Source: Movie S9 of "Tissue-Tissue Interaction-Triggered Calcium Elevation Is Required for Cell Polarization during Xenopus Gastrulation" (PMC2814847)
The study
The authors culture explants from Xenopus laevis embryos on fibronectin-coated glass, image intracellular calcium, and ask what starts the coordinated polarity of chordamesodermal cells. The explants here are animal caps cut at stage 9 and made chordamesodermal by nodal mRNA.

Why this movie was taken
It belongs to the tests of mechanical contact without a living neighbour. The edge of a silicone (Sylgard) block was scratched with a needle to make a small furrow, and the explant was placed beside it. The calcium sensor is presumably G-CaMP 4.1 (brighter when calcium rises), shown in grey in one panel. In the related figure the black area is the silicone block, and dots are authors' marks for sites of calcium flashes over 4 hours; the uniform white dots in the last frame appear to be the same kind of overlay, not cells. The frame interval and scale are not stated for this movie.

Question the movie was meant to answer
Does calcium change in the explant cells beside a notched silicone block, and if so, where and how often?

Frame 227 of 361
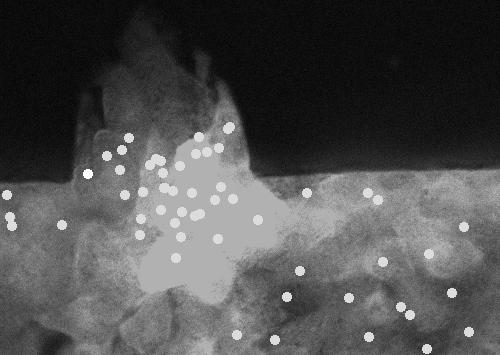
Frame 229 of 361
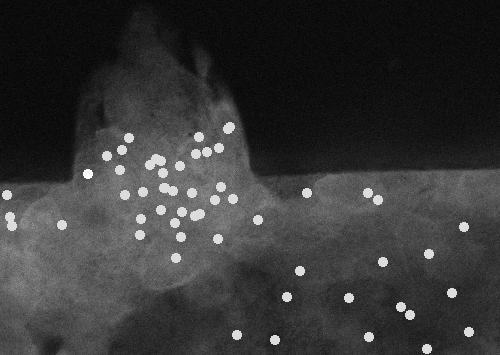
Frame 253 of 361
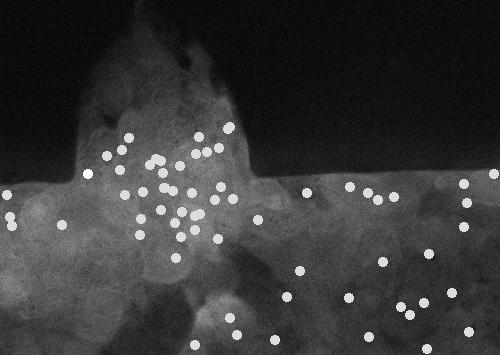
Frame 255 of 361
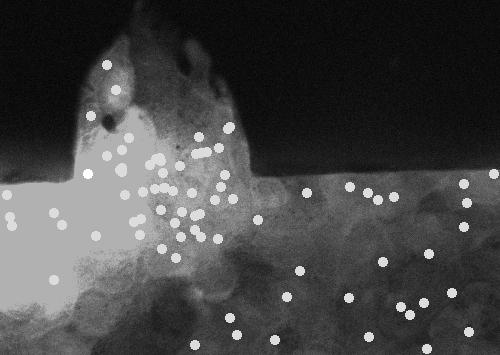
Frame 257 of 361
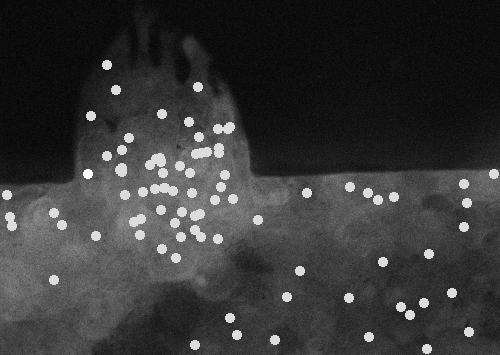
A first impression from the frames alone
Two large calcium events fill complementary left and right territories that meet near the same axial line. At frame 227 saturation fills the mouth and right column base and stops at a fairly straight edge along the column axis, while most of the left column stays dim. At frame 255 saturation fills the left column and left sheet and stops at a similar position; the right column is only moderately bright and becomes brightest at 256. A repeated edge suggests a functional seam, such as weak gap-junction coupling or different excitability. In frames 31-52 the entering front looks like two cell blocks with a dark gap or line between them, so the seam could be an old join (speculation). The seam is not absolute, because the event at 180-181 crossed it, and signal also appeared on the left at frame 228.

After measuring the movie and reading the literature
Two calcium flashes light opposite halves of column
Two large calcium flashes in frog embryo tissue growing into a notch in silicone filled nearly opposite halves, and three of five large events stopped near the same place, but the other two crossed it, so a lasting barrier is not shown.

What the finding most needs was not tested: nobody measured coupling between left and right cells, and the movie is too slow to follow a wave. So the cause is open.

As the explant crawls into the silicone notch, a column of cells forms in which large calcium events flare. The first reader saw two of them, at 227 and 255, fill opposite halves and proposed a functional seam.

The opposite halves are real, in one pair from one explant. At a high threshold the two share 4% of column pixels, against 22% expected, and leave 9% unfilled. At that threshold the edges meet within 10 px in 11 of 11 rows; at a lower one they overlap by 9-50 px and at a higher one stand up to 24 px apart. Fourteen per cent of arbitrarily shifted maps are as anticorrelated, and no complementarity remains once a smooth left-right trend is removed. This is a broad split, with a shared limit that depends on threshold. It is a bent outline.

Across the movie there are 5 large event runs in the column. With one rule for all, 3 of 5 (210, 227-228, 316-317) have a left limit near x 131-143; 2 of 5 cross, at 181 and in 254 and 256. Event 180-181 also shows an edge near the line in one frame and a filled column in the next, so in this run a single frame was not the final limit.

The run at 254-256 goes from mouth and right centre, to left, to the upper and right column. I first thought recent firing shaped 255. The position-controlled test came out against that (+0.19, and +0.41 on the right), so I withdraw it.

My best reading is ordinary partial waves, sparsely sampled, ending near the same borders in some events (about 0.6). The 40 s interval is inferred from the 4 h in Figure S2. A leaky seam remains possible (about 0.25). The proposed origin in an early join is not supported: the early dark line moves up and right, away from the edge.

Three other movies, none with a furrow column, show patch-limited events but no fixed-line pair. The paper plots flash sites for this explant and describes confined and spreading events, but not territories; Figure S1 adds only a timeline. Waves confined by tissue boundaries are known in fly wing discs. Faster imaging with a membrane label and a coupling tracer would decide.

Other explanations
1. Leaky row of weakly coupled or differently excitable cell borders near mid-column (about 0.25). For: 3 of 5 runs limited there, 227 and 255 meeting within 10 px in 11 of 11 rows at the 0.8 level. Against: 2 of 5 runs cross; agreement depends on threshold; no continuous axial outline seen there, only the left side of one mouth cell below about y 235; coupling never measured.
2. Persisting join of the two cell blocks at frames 31-52 (about 0.03). Against: the early line, carried by patch matching, is at x 178-225, y 81-136 by frame 225, whereas the 227 edge is at x 118-148 for y 165-255. Tracking is approximate (mean patch correlation 0.79 to frame 110, 0.90 after).
3. Clipping, blur or overlapping layers as the main cause (about 0.1). For: edge agreement changes with threshold and glow reaches over the silicone. Against: left and right swap, so a fixed brightness pattern cannot explain the pair.
4. Refractory recovery shaping 255: tested and not supported.

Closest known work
Nearest opened outside the source: PMC5317010 (passages). Drosophila wing-disc waves are confined by pouch and hinge boundaries, with a proposed refractory period. Same: multicellular waves stopping at a border. Differs: stable patterned domains in an epithelium and many waves.
PMC2814847 (opened, source): same explant; confined and spreading events; no territories.
PMC2928752 and PMC4980486 (not opened, abstracts only): astrocyte gap-junction wave model; slow waves in mechanically stressed wing discs.
The earlier Xenopus convergent-extension wave paper (reference 9) was not found by search and not read.
Left as new: one complementary pair and a left limit shared by 3 of 5 runs in one furrow explant.

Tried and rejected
Refractoriness: sign reversed once position was controlled, withdrawn. Cell-by-cell complementarity: partial correlation 0.00. Automatic steepest-edge clustering: failed on 210 (x=229), so p=0.79 is unusable; replaced by one threshold rule for all frames. Dense optical flow gave no output; patch matching had 1-22 px forward-backward error, and its carry to 313 bunched up below y 228. Repeated frames: none found. Old join: not supported. S10 event areas overlapped by 0.16-0.99 of the smaller one (0.99 is consecutive frames 205-206), S1 by 0-0.99; low overlaps in S1 were patches in different places.

